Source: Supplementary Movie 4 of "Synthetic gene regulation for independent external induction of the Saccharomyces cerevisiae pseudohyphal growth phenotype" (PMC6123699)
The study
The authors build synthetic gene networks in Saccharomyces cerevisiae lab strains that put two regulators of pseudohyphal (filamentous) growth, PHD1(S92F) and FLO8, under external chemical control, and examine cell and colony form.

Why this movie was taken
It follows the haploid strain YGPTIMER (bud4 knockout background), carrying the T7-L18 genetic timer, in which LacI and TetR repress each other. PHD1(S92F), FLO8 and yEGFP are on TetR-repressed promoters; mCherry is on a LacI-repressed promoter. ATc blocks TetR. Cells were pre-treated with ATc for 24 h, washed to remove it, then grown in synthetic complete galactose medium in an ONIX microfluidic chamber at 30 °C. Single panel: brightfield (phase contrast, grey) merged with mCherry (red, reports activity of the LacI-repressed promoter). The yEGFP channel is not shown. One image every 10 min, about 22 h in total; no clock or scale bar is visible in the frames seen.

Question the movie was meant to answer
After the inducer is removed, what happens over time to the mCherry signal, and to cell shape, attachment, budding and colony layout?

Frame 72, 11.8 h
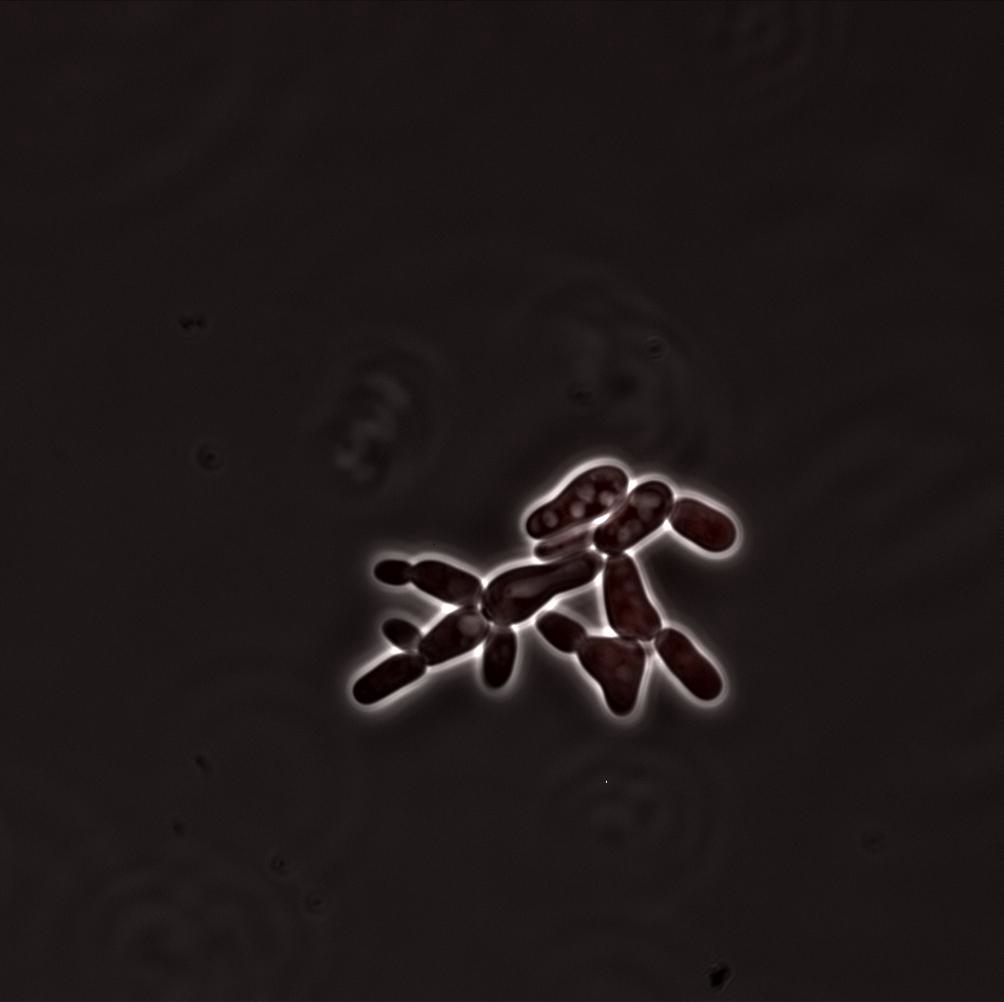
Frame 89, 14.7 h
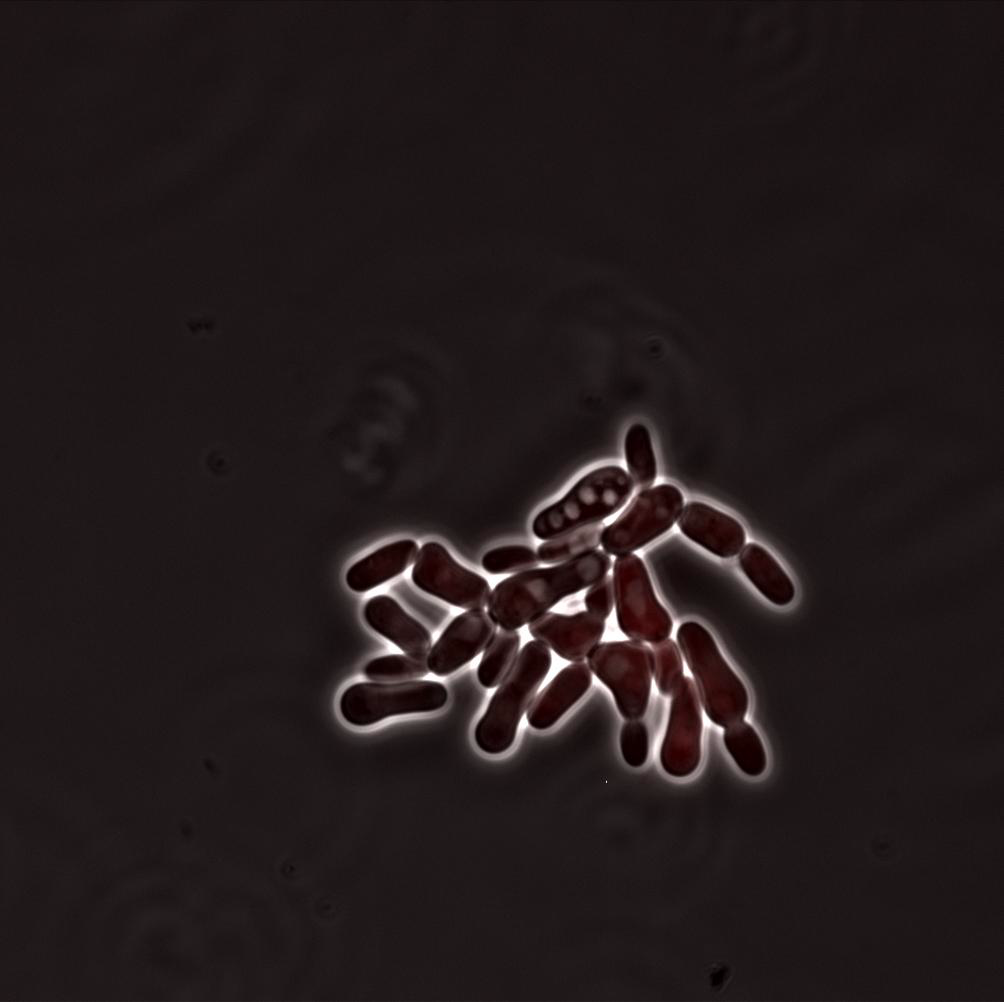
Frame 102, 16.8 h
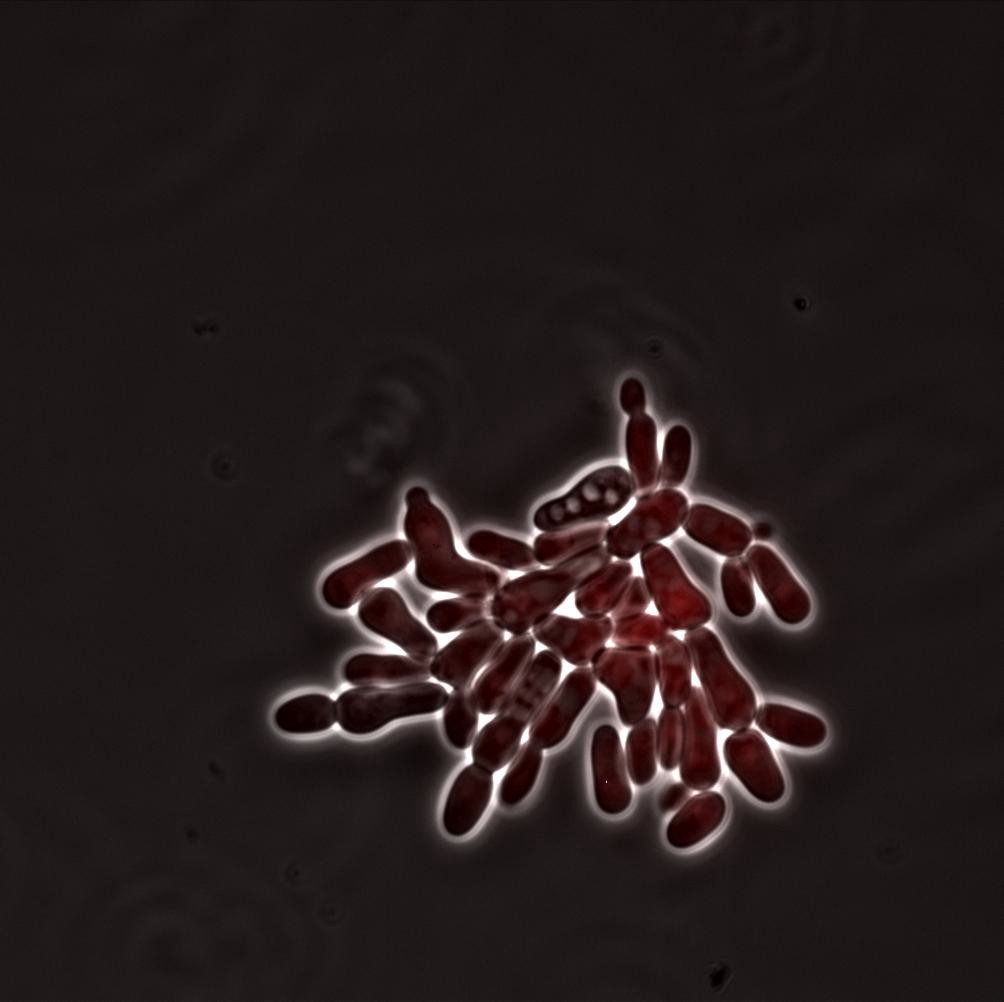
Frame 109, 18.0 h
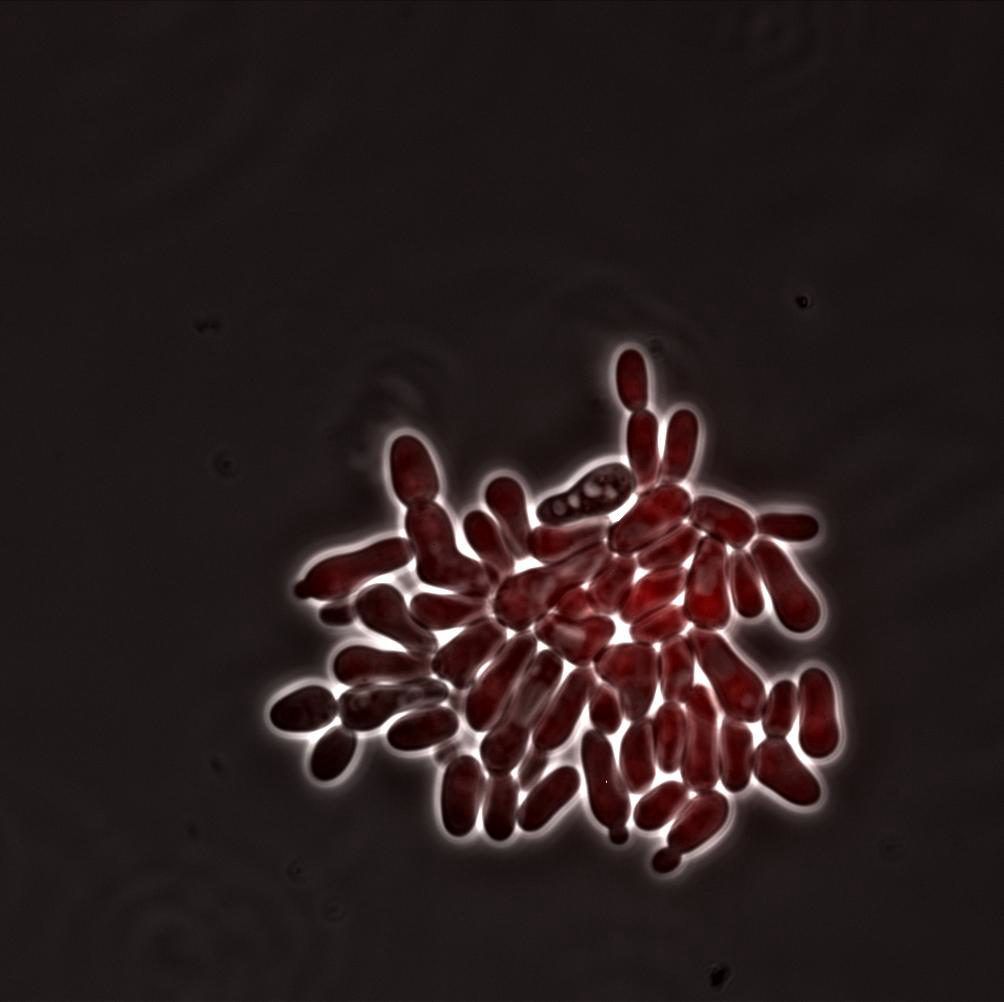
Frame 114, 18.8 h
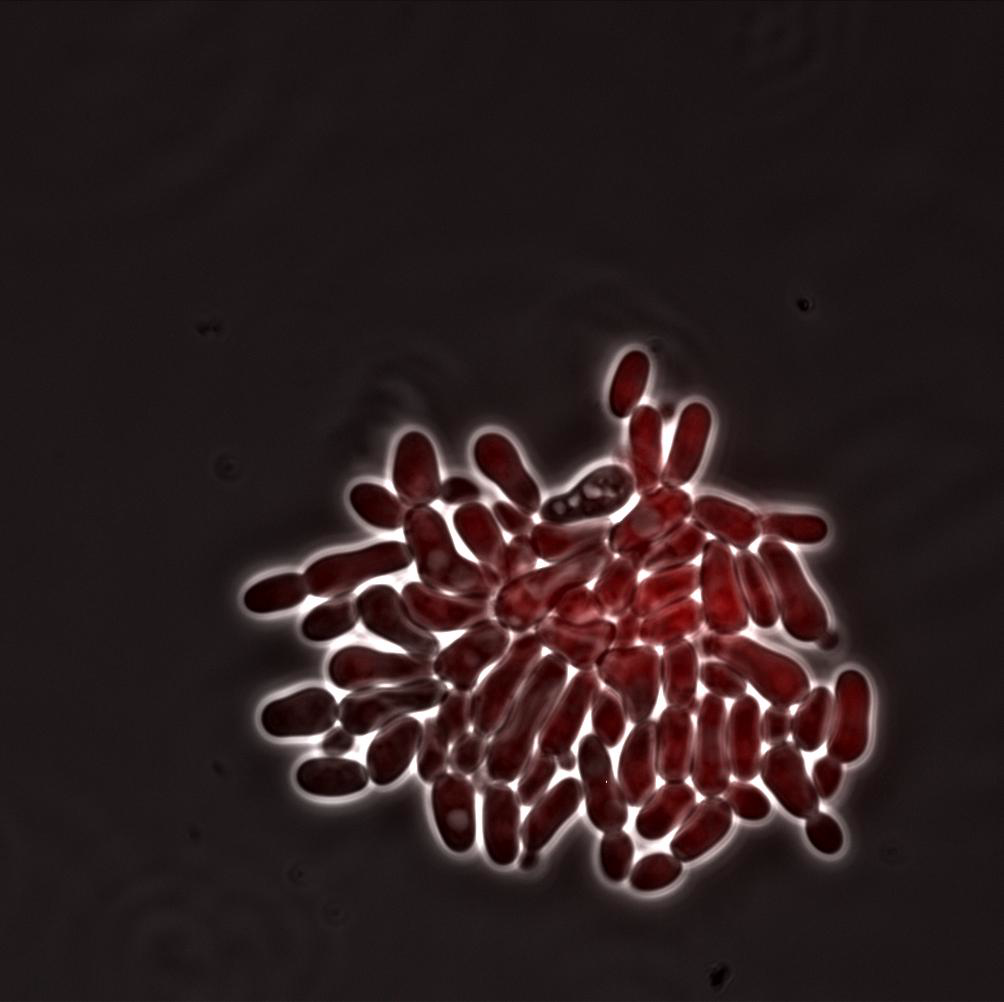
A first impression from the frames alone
MCherry switch-on follows elapsed time better than number of divisions. Seen: the first daughter's lineage leaves its low mCherry plateau at about 12.5-13 h. The lower rod's lineage follows mostly after 13.8 h, although it had made the most cells and should have diluted LacI most. The second daughter first buds at about 12.3 h, yet its branch rises from about 14.5 h, after roughly one division. Lineages with very different division histories therefore switch within about 2 h of one another. Established: if a stable repressor is lost only by growth dilution, the fastest-growing lineage should switch first and a barely growing one much later. Inference: active LacI turnover, unequal starting LacI, lineage-specific thresholds or a shared change in the chamber may set the timing, rather than a division counter. The non-budding upper rod never clearly switches, but it looks unhealthy and is a poor counterexample.

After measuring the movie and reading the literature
Yeast timer resets sooner in more-diluted branches
In one small yeast colony, three founding branches turned their red reporter back on roughly 2 to 4 hours apart although one had grown much less, and they did so in the order in which a companion green signal had been diluted, so elapsed time alone is not shown to set the switch.

The deciding tests could not be run: there is no LacI readout, no second timer colony and no change of growth rate. What follows rests on three growing founder families and one arrested cell.

After inducer washout this strain should lose LacI and release the mCherry promoter. The first reader argued that lineages with unequal division histories switch together, so elapsed time matters more than dilution.

The onset times are right: 12.5 h in the first daughter's lineage, 14.3 h in the lower rod's and the mother, 14.8 h in the second daughter's branch, at 5 units above minimum. Background is flat over this period.

The main argument is not. The lower rod's lineage had seven cells against six at 13 h, but the first daughter began as a half-size bud, and by area the two had grown alike (2.78 and 2.86 doublings). Movie 3 shows the same cells in yEGFP, on a TetR-repressed promoter like lacI. At 12 h GFP is lowest in the first daughter's lineage (44), then the lower rod's (52), then the mother's family (91). The three founders switch in that order at 6 of 6 usable thresholds.

A second correction went against my own first draft. I had treated the mother's slow growth as evidence for repressor loss without growth, with one of her buds wrongly counted in the lower rod's lineage. With families rebuilt, total GFP in each growing family changes little from 5 to 16 h, so its level falls mainly because area grows. GFP at onset is then similar across founders (51, 44, 51 at 1.3x minimum).

Some evidence still favours the reader. Onset time scatters less than doublings at 6 of 6 thresholds, and less than GFP at 4 of 6. The mother's family switched after 1.7-1.9 doublings, the lower rod's after 2.7-3.3. The first daughter's and lower rod's lineages, with similar growth, switched 1.3-3.5 h apart. GFP falls about fivefold in the arrested upper rod, which never clearly switches. Three founders cannot weigh these against each other.

Seen: onset order, growth and GFP in this colony. Inferred: GFP follows LacI. Untested: LacI turnover and thresholds.

The most likely account is ordinary repressor dilution with some lineage variation. The paper shows the 12-18 h transition (Fig. 6b) and puzzles over reset within about four generations, without comparing lineages in what I read. Dilution control of switches is known, and summing mother and progeny to account for it has been done in yeast.

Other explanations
1. Dilution plus growth-independent LacI loss, compressing onset times (about 20%). For: time scatters less than doublings (6 of 6); U loses GFP without growth. Against: total GFP is roughly kept in the 3 growing families; U is arrested and its loss may be bleaching or leakage.
2. Lineage-specific thresholds or inherited state as the main cause (about 15%). For: D1 and L grow alike but switch 1.3-3.5 h apart; L has the lowest mCherry minimum (7.2 versus 10.7-14.1); cells cluster by lineage in the mCherry-GFP plane. Against: onset order follows GFP in 3 of 3.
3. Shared change in chamber or display (about 5%). For: clustered onsets. Against: flat background, founders 2-5 h apart, U does not follow (its mCherry 23 versus 54 in neighbours at frame 121).
4. Strict clock independent of growth (about 5%). For: time is tighter than doublings. Against: 2.2-5.4 h spread in the order of dilution; with 3 founders it cannot be excluded.
Within a lineage at one time mCherry and GFP correlate positively (L rho 0.74-0.90 at six times). This is against a simple cell-by-cell dilution reading, though thickness and bud age could produce it.

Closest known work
NEAREST: PMC6123699 (source, opened): same cells, same 12-18 h transition, remarks on the few generations before reset. Left as new: only the per-founder onset, growth and GFP comparison in this colony.
PMC9633002 (opened): budding yeast, sums mother and progeny GFP to separate dilution from production delay, and finds dilution does not explain faster repression. Same method of accounting, natural GAL1 system.
PMC12024649 (opened): E. coli, growth rate sets dilution and so the sensitivity of regulatory switches. Same principle, no washout timer.
PMC6783536 (opened): theory of slow transient hysteresis including a mutual-repression LacI/TetR network; no lineage timing in the passages read.
PMC9518899 (not opened, abstract seen): growth-feedback model of toggle switches.
Ellis et al. (ref. 12) and Wu et al. (ref. 37) were not available at the ids tried, so prior reporting there is not excluded.

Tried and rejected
My own first reading (M family switches at up to twice the GFP of L, so dilution fails) used the mother and D2 as separate traces with X in L; with families corrected the excess is 1.2-1.4x. Growth-corrected production onset for corrected families: unusable, edge of window; the earlier four-trace version gave D1 11.7, D2 13.8, L 14.0, M 14.7 h. Single-cell mCherry-GFP correlation as a dilution test: confounded by thickness and bud age. GFP as an exact LacI gauge: rejected (early saturation; U loses GFP without growth). Illumination gradient from brighter right-hand cells: 8-bit background is flat but cannot fully exclude one; fold-of-minimum onsets do not depend on it. First segmentation lost cells with open halos and was replaced. U as a non-growing control: arrested and vacuolated, so weak.

